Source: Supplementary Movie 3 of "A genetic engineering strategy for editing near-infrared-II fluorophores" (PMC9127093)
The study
The authors make fluorescent probes by placing cyanine dyes inside fragments or re-engineered versions of human serum albumin produced in yeast, and test them for imaging in living mice.

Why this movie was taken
It tests one probe for imaging the lymphatic system. The animal is a living, anaesthetised, shaved mouse with congenital lymphedema (strain and genotype not given). It received IR-783@TDIII: the dye IR-783 held by a protein of three linked copies of albumin domain III. The injection site for this mouse is not stated. An 808 nm laser excites the dye and an InGaAs camera collects its second near-infrared (NIR-II) emission. The cyan is a display colour; brighter means more dye signal. A title card comes first, then a single view at 2.5× magnification, about 87.8 µm per pixel in the original images. Lymph nodes and lymphatic vessels were the imaging targets; nothing is individually labelled in the frames shown. No clock or scale bar is visible in them, and the frame interval is not given.

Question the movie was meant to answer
Where does the dye signal appear over time in this mouse, and what shapes does it outline?

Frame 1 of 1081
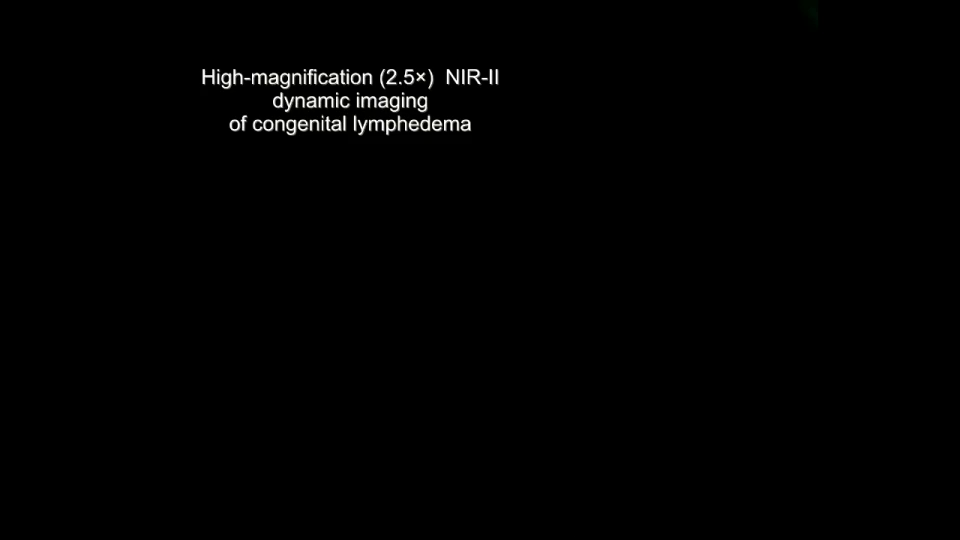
The lymphatic system drains fluid and protein that leak from blood capillaries into the tissue. Blind-ended initial lymphatics take these up through flap-like junctions between their endothelial cells; collecting vessels, with valves and contractile muscle in their walls, then pump the lymph through nodes and back to the veins. Albumin-sized proteins re-enter blood capillaries poorly, so from the interstitium they leave mainly by lymph. The probe exploits this: IR-783 sits in three linked albumin domain III copies, a carrier probably large enough to follow that route, and its NIR-II emission reports where the dye has travelled.

In congenital lymphedema, drainage is defective from birth. In other models and patients, vessels may be missing, too small, dilated or leaky, with failing valves, so tracer can stall, reflux into skin or detour through collaterals. Which defect this mouse carries is not given, and dye outlines alone may not separate these causes.

No vessel or node is outlined yet. The body is dark beneath the caption, apart from a barely detectable glow at one edge of the field, which could be early dye, autofluorescence or stray light, so the darkness cannot be read as absent drainage. The test is whether dye later fills discrete tubes and nodes or spreads diffusely.

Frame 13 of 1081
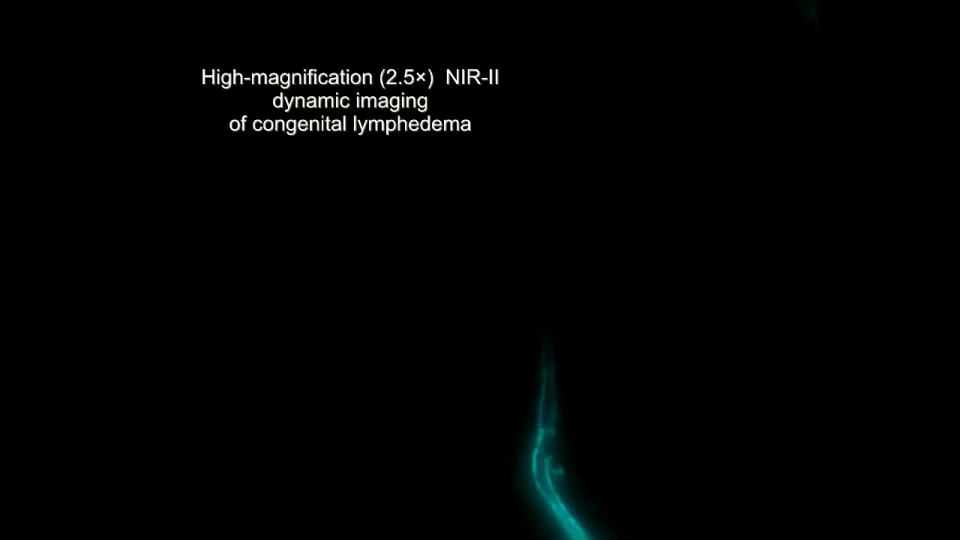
Lymph is now carrying the probe through discrete conduits, most likely collecting lymphatics. Between frames 9 and 11, two narrow, roughly parallel tracks fill from nothing: they enter from one edge of the field, bend together and taper away, joined by a short crosslink. The signal is strongest where they enter and fades along their length, suggesting that dye arrives from beyond that edge, perhaps from a limb injection. A blood-borne tracer would probably have lit vessels across the field, but most of it stays dark.

Filling continues over the last frames: the tracks brighten, their faint far end becomes visible further on, and the inner vessel gains a hooked end with a short side stub. These could be a branch, a collateral or a segment stopped at a valve. Without a clock, flow speed cannot be judged.

At least some vessels are therefore present and conducting. The surrounding haze may be light scatter or leaked dye, and no node is evident. The glow at the far edge has barely changed, weakening its reading as early dye.

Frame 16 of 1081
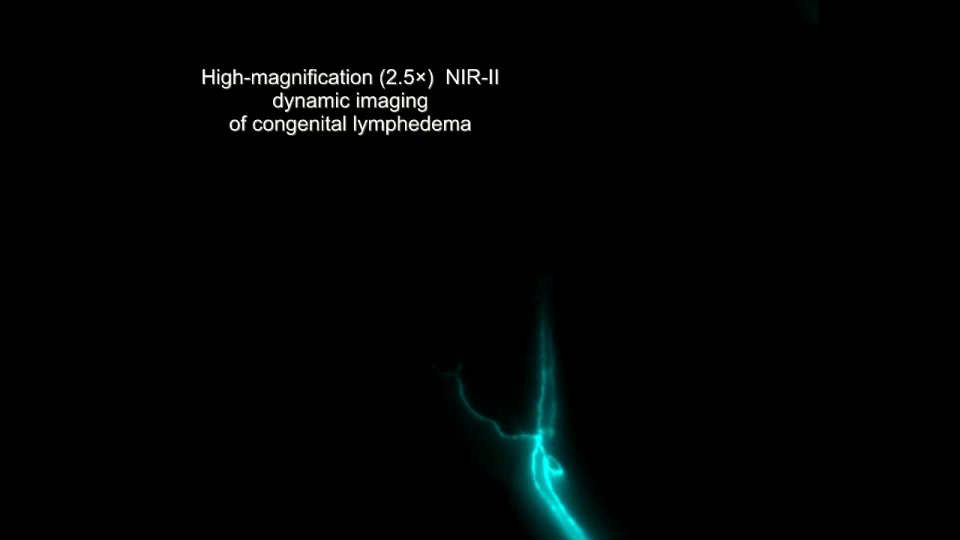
Lymph has opened a second route. A thin, winding side vessel fills outward from the main tracks, near their crosslink. First a single dim line appears, then it brightens and its far end forks. Dye is therefore moving away from the trunk into this branch, which could be a forward-draining collateral. It could also be a tributary filling backwards, as happens in other lymphedemas when valves fail; the outline alone cannot separate these.

The inner vessel now joins the outer one at this junction, and its hook has closed into a small loop. A stop at a valve now looks less likely than an incompletely filled interconnection. The main tracks also brighten strongly and fill further, so more dye is still arriving from upstream.

The haze grows mostly around the brightest vessels, fitting scattered light, though leakage is not excluded. The new branch is sharply confined, without obvious spread into skin, and no node is evident.

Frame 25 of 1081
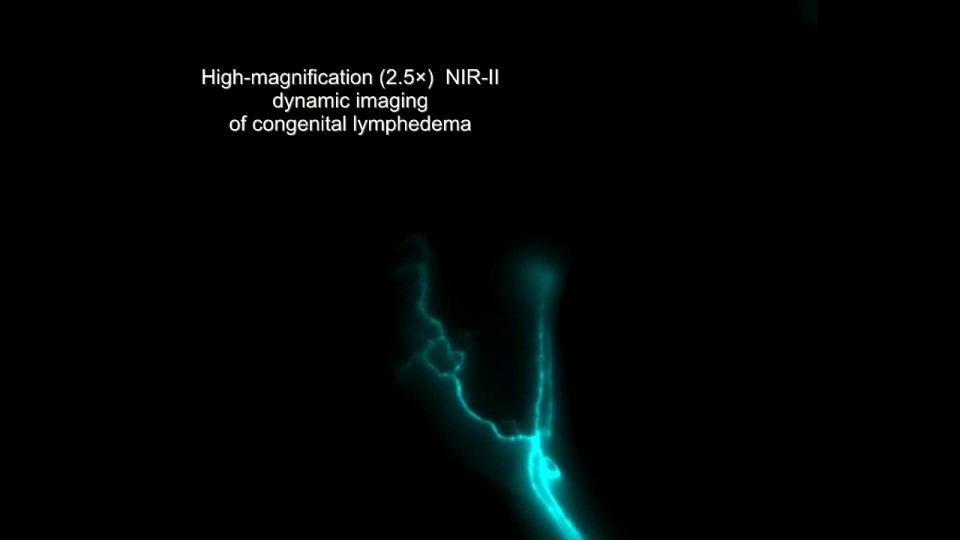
Lymph is pushing further into the side route, which turns out to be part of a mesh. The two arms of the earlier fork fill around and meet as a polygonal ring with a smaller loop beside it. Dye then leaves the ring along a winding vessel and a fainter twig, and another faint twig appears near the trunk. Closed loops are typical of initial lymphatic networks in skin, so filling them from a trunk raises the likelihood of backflow through failed or absent valves. A looping collateral remains possible, since valves and depth are not resolved.

Meanwhile the main tracks deliver dye to a soft-edged patch at their far end, which appears early, brightens and stays in place. This is the first candidate node, probably deep enough to blur; vessels diving into tissue or local pooling could look similar. Forward transport therefore persists alongside the detour. The mesh walls stay sharp, while haze around them slowly grows, so limited leakage cannot be excluded.

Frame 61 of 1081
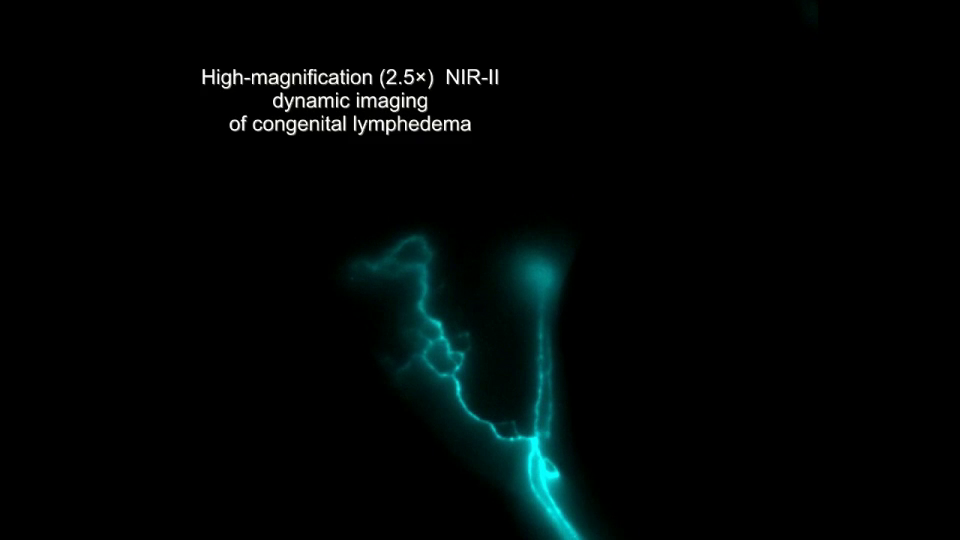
Lymph carries the probe deeper into the side network, then the advance slows. Beyond the polygonal ring, the winding vessel fills around a larger loop and sends dye outward into a blurred, sideways-running end. Most of this extension happens in the first half of the interval; later the same paths mainly brighten. Small meshes beside the ring and near the trunk also become clearer as weakly filled segments close into loops. This strengthens the case for an interconnected superficial plexus, but still does not distinguish backflow from a looping collateral.

The candidate node brightens while keeping its place and soft outline, consistent with dye accumulating in a deep node, though pooling remains possible. The incoming trunk has stopped brightening and looks slightly thinner, so upstream delivery may be easing while downstream sites still fill. The slowdown could reflect falling driving pressure, resistance in narrow vessels, or dilution below detection. Haze broadens through the neighbouring tissue, yet vessel walls stay crisp, so scatter and slight leakage both remain possible.

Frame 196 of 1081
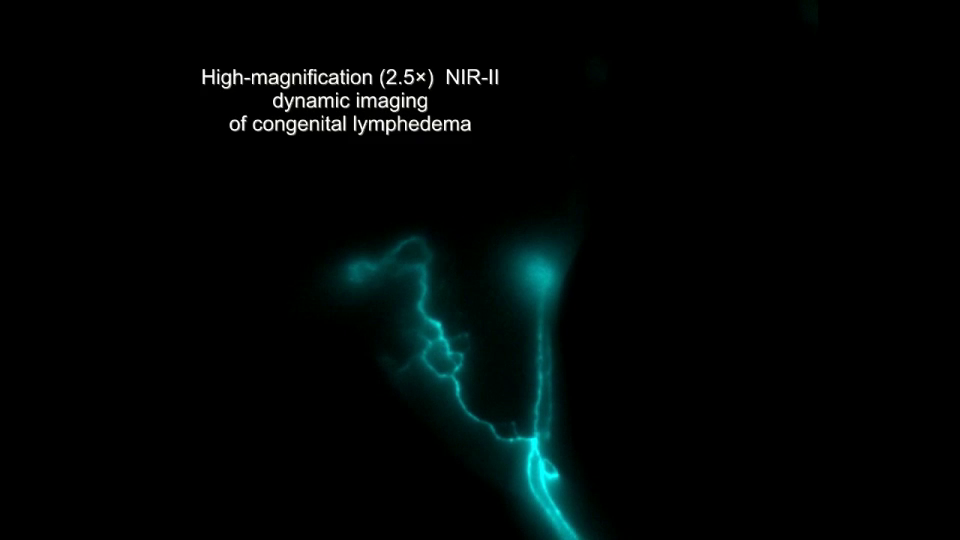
Lymph has largely stopped opening new paths in the side network, and dye is now collecting at the ends of the paths already filled. The blurred end beyond the larger loop gradually brightens into a compact, rounded patch that stays in place, a second candidate node. This shifts the balance somewhat toward a looping collateral that drains onward, although a plexus pooling dye in deeper tissue could look the same.

The first candidate node keeps gaining dye, by about a quarter, before it levels off. Over the same time the trunk fades by about a tenth, the winding vessel between trunk and ring by about a third, and the small mesh near the trunk loses part of its outline. Vessels clearing while their endpoints still gain fits easing upstream supply, as suggested earlier, with dye held downstream.

Late in the interval, a very faint trace fills beyond the first candidate node at about frames 175–191, then fades again by 196, while a dim, separate patch emerges well beyond it and persists. Dye is probably passing onward toward a further, deeper node. Brief filling followed by clearing could be a single bolus of lymph, but both signals sit near detection. Haze barely spreads, so there is no sign of growing leakage.

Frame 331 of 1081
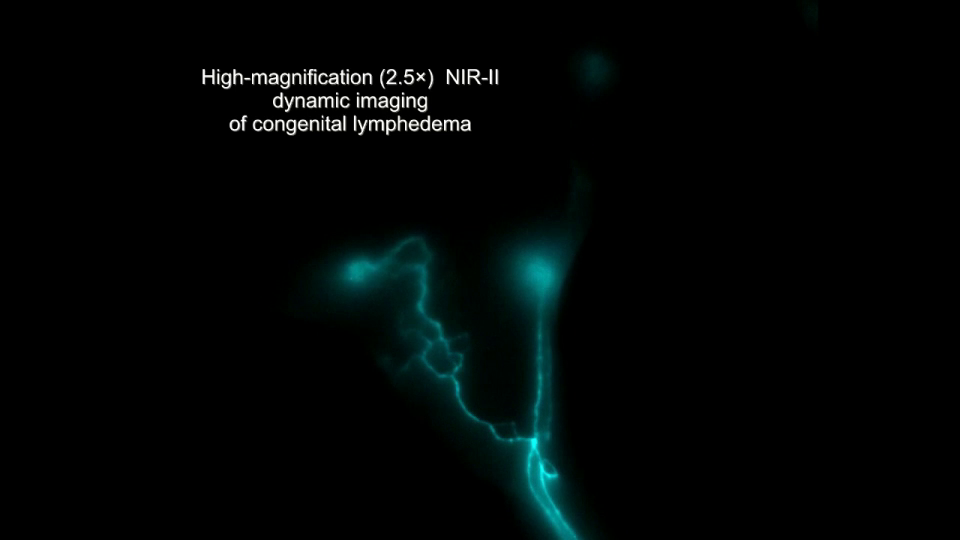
Lymph is now leaving the first candidate node in regular boluses. The vessel beyond it fills and clears repeatedly, peaking near frames 225, 263 and 301, and the part nearer the far patch fills a few frames after the part nearer the node. Rhythmic, travelling filling of this kind is what phasic pumping in a collecting vessel would produce, although its diameter is not resolved. The dim patch downstream brightens into a rounded spot that keeps its place, as expected of a deeper node receiving these boluses. A dark gap still precedes it.

The second candidate node also becomes brighter and more compact, by nearly half. Late in the interval its feeders empty locally: the loop's arms lose up to half their signal near 307–315, and the winding vessel by the ring about a third near 325–331. The emptying spreads from the patch back toward the trunk, and the arms are already refilling, so this is a passing event more than washout. It could be a contraction wave or clearer lymph moving through.

The trunk weakens by about a quarter, while the small mesh near it shows its loop again, so its earlier loss of outline was not lasting clearance. The first candidate node holds roughly steady. Haze does not spread.

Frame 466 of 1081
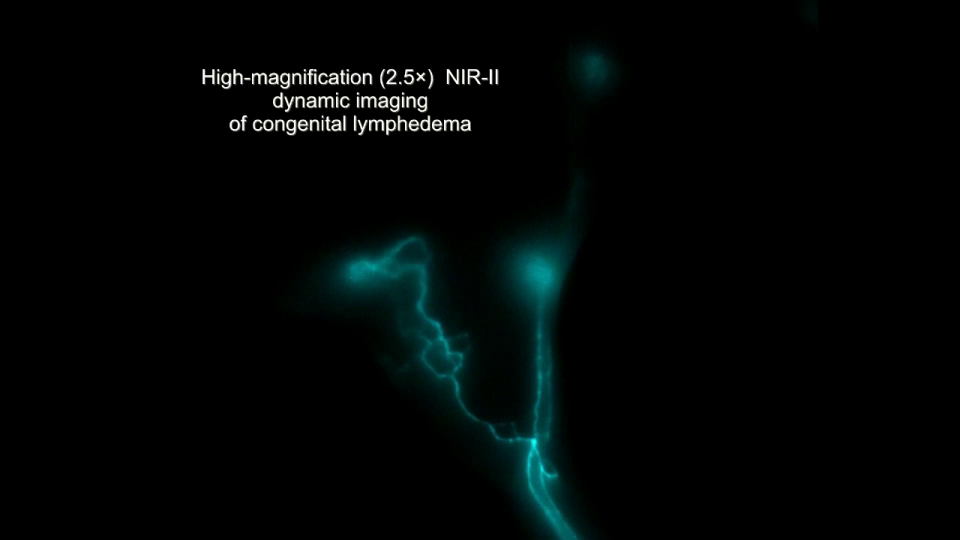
Lymph keeps moving beyond the first candidate node in a steady rhythm. The post-nodal vessel fills near frames 343, 391 and 437, about every 46 frames, with the end nearer the far spot about ten frames behind. The far spot gains more than half again in place, so it fits a node fed by this pumped route better. The stretch just before it is now bridged only at the edge of detection.

The small loop off the trunk also opens and closes in outline, near 367, 407 and 447, a faster rhythm of about 40 frames. Two different rhythms in one field cannot come from flickering illumination, and separate vessels contracting at their own rates is the likeliest cause.

In the side network, the faint outer twigs lose dye while the winding through-path mostly stays filled. They are probably poorly supplied minor links being washed out. The winding vessel just beyond the small mesh loses about 60% of its signal near 443, then refills within about ten frames. Such a short, reversible loss fits local contraction or a gap between dye packets.

The second candidate node now looks more elongated, with both arms of the larger loop running into it. This weakens my earlier reading of a compact node, and converging vessels or pooled dye remain plausible. Haze does not expand.

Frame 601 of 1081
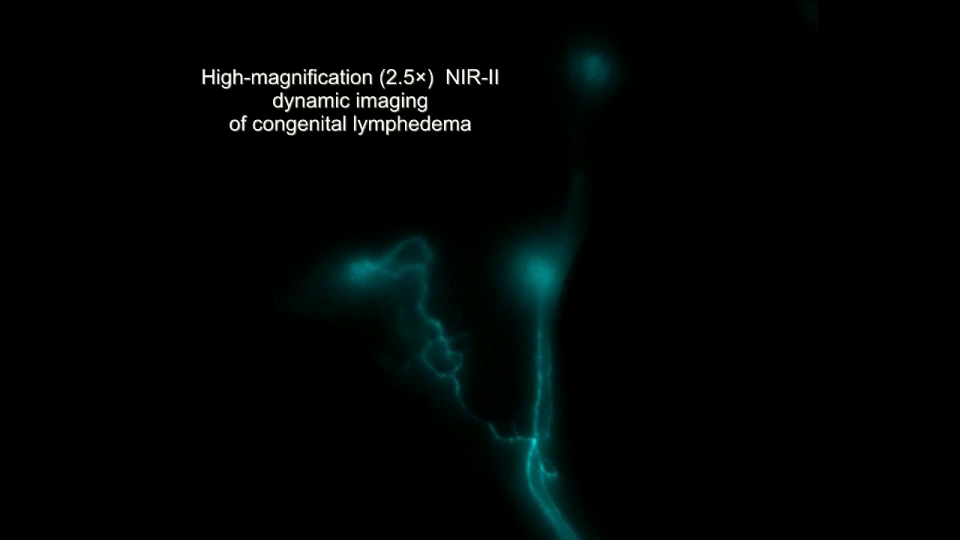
Lymph in the side network is now emptied and refilled segment by segment, while the post-nodal vessel keeps its beat, filling near frames 481, 525 and 573. Part of the larger loop's outer arm drops out near 560 and returns. The winding vessel just beyond the ring then loses about half its signal by 587 and refills within about ten frames. That loss begins at one site and spreads in both directions along the vessel. A packet of clearer lymph would travel one way, so a local contraction spreading from its starting point fits better. The stretch between the small mesh and the ring then thins almost to nothing by 601, near where it narrowed before.

The second candidate node brightens until 587, as its feeder empties, then drops by about a quarter by 601. Dye may have been pushed into the patch and then moved on or back. Strong retention would predict a steadier signal, so converging vessels or a draining pool become somewhat more plausible.

The trunk dims by about a fifth, so overall supply is still falling. The first candidate node loses only slightly and the far spot gains about a quarter, so dye persists along the central route, with no expanding haze to suggest new leakage.

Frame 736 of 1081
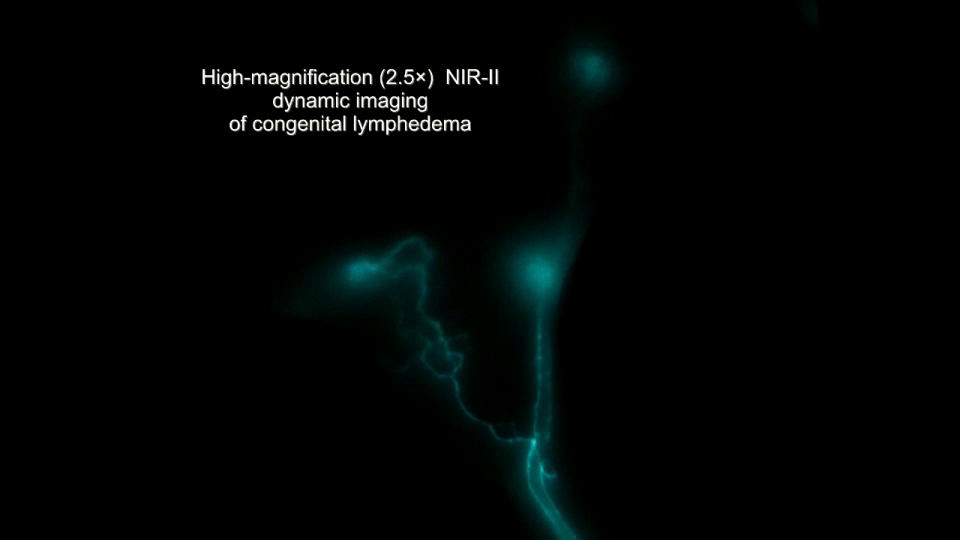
Lymph in the side route is still emptying and refilling one short segment at a time. The stretch between the small mesh and the ring refills by about frame 621. Both arms of the larger loop then lose their outline near 615–625 and regain it by 637. Late on, the winding vessel just beyond the ring loses about three quarters of its signal near 713, while the vessels on either side stay filled, and it is only partly refilled now.

This last gap opens at nearly the same site as the one near 587 and again spreads outward in both directions over about ten frames. Steady washout would not reverse like this, and dye packets would drift one way, so recurrent local contraction is the best fit. It would imply muscle, which normal initial lymphatics lack, so this part of the route may be collector-like or abnormally muscularised. A wave spreading both ways does not reveal which way the lymph flows, nor whether valves work.

The post-nodal vessel keeps beating, with fillings near 619, 669 and 721, each reaching the end nearer the far spot some eight frames later. The candidate nodes and far spot hold roughly steady, so this traffic no longer adds much dye. Haze does not expand.

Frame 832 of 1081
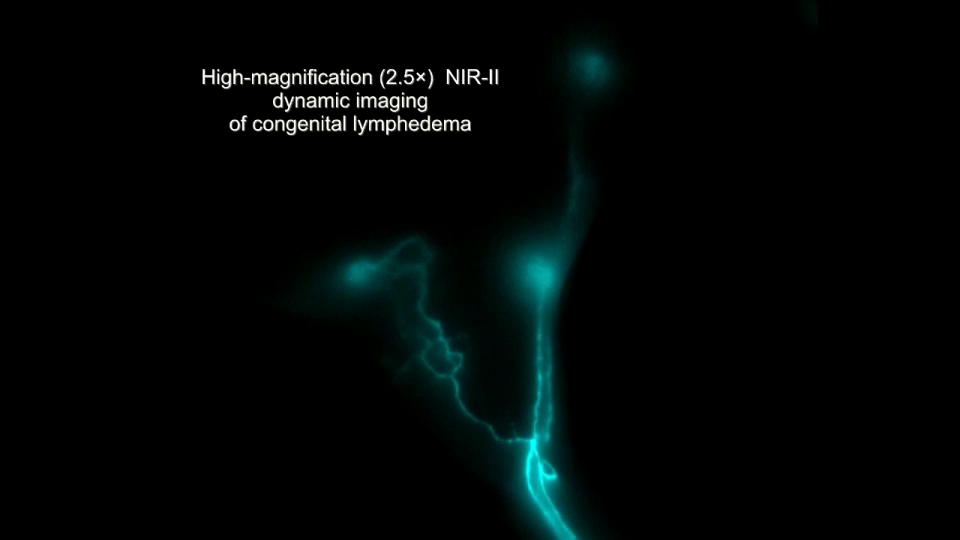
A fresh pulse of lymph has brought new dye into the trunk, so the upstream depot was not exhausted. Between frames 821 and 827 the trunk's signal more than doubles, the small loop off it fills completely, and the fainter vessel parallel to the central route sharpens. The trunk tissue shifts sideways at the same moment, after hundreds of frames of near stillness, so limb movement or a deep breath pressing on the depot or its vessels is the likeliest driver.

The pulse already passes on. The first candidate node gains about a third, the winding vessel from trunk to ring refills from a low level, and the trace beyond the first node returns sharper, supporting a real conduit. The second candidate node and far spot do not change, which argues against a general gain in illumination.

Before the pulse, the side route kept emptying and refilling locally. The larger loop's outer arm fades near 777 and returns as the winding vessel beyond the ring empties near 800, again from the same site and outward both ways. Emptying therefore recurs nearer the trunk after the loop, as a contraction wave running back against outward flow could do, while the refilled arm is consistent with dye pushed onward.

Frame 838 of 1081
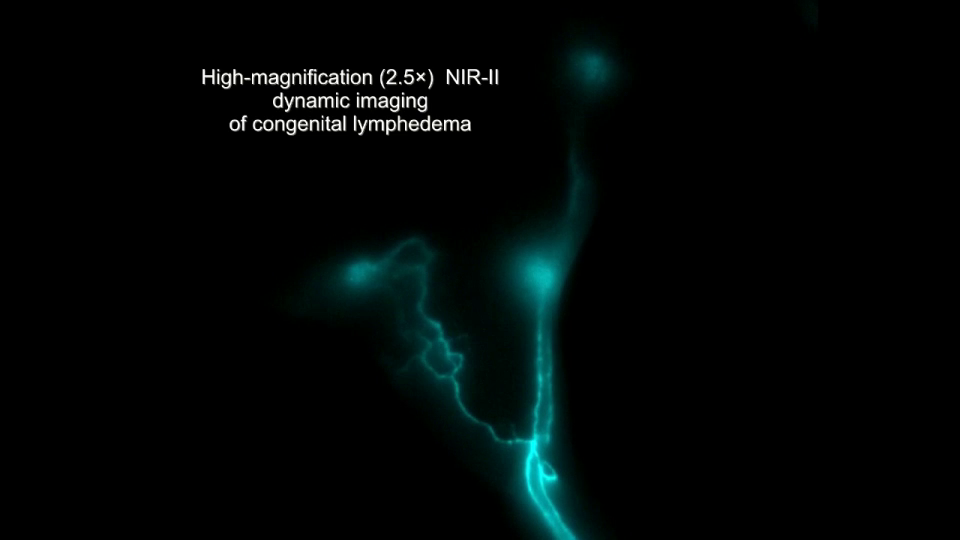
Lymph in the trunk holds the dye that the recent pulse delivered. Both incoming vessels stay bright and the small loop remains filled, so the pulse was more than a momentary flicker. It has not visibly drained back upstream either, though too little time has passed to credit working valves.

This dye is moving on in both directions available to it. Along the central route, the first candidate node gains a little more and the trace beyond it strengthens slightly. Along the side route, the winding vessel from the trunk to the ring, the ring itself and its faint outer twigs continue a gradual rise that began with the pulse. They rise almost together, with no sharp filling front moving out from the trunk, so this looks like slow inflow into vessels that already held dye.

The second candidate node stays essentially level and the far spot rises only slightly. Any dye from the pulse has therefore barely reached the two most distant sites, as expected if they lie furthest along each route and dilute a brief delivery.

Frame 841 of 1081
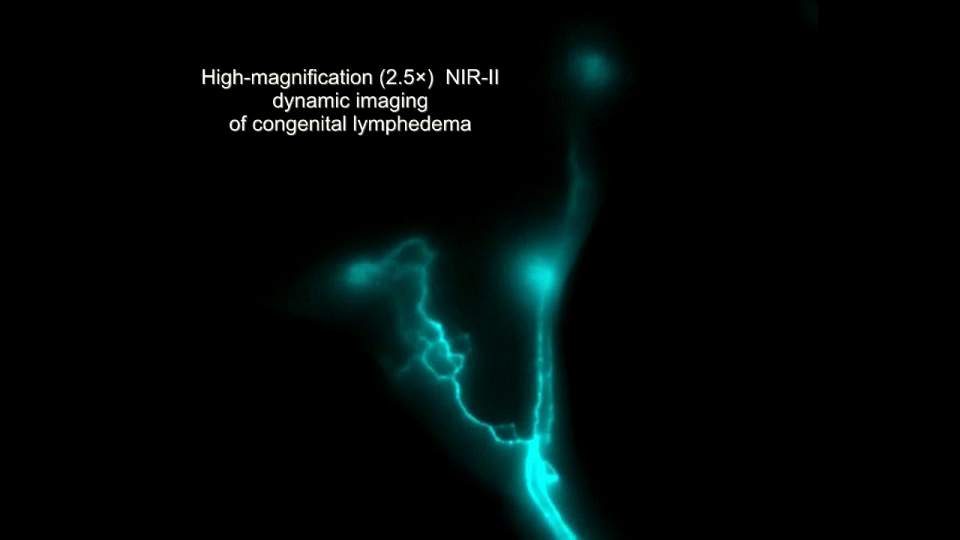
A second, stronger pulse of lymph enters the trunk and this time spreads into the side route. The incoming vessels and their small loop brighten by about 40%, while the small mesh next to the trunk regains its outline. The winding vessel and ring about double, the outer twigs brighten with them, and the small mesh closes. Dye-rich lymph is therefore passing from the trunk into the plexus, so no valve at that junction is blocking outward flow. Whether that is backflow into a tributary or forward flow through a collateral remains open.

Such rapid filling, including side twigs that had faded, suggests a pressure surge that distends weakly filled vessels. The tissue also shifts slightly during the surge, so upstream compression by movement is plausible, with contraction as an alternative.

The central route responds too. The first candidate node gains about a quarter, the trace beyond it sharpens, and the far spot begins to rise, by less than a fifth. The second candidate node lags furthest behind. These unequal gains argue against a uniform illumination gain. The trunk's vessels appear to merge, which probably reflects a saturated signal more than true dilation, and the added haze hugs them, as scatter would.

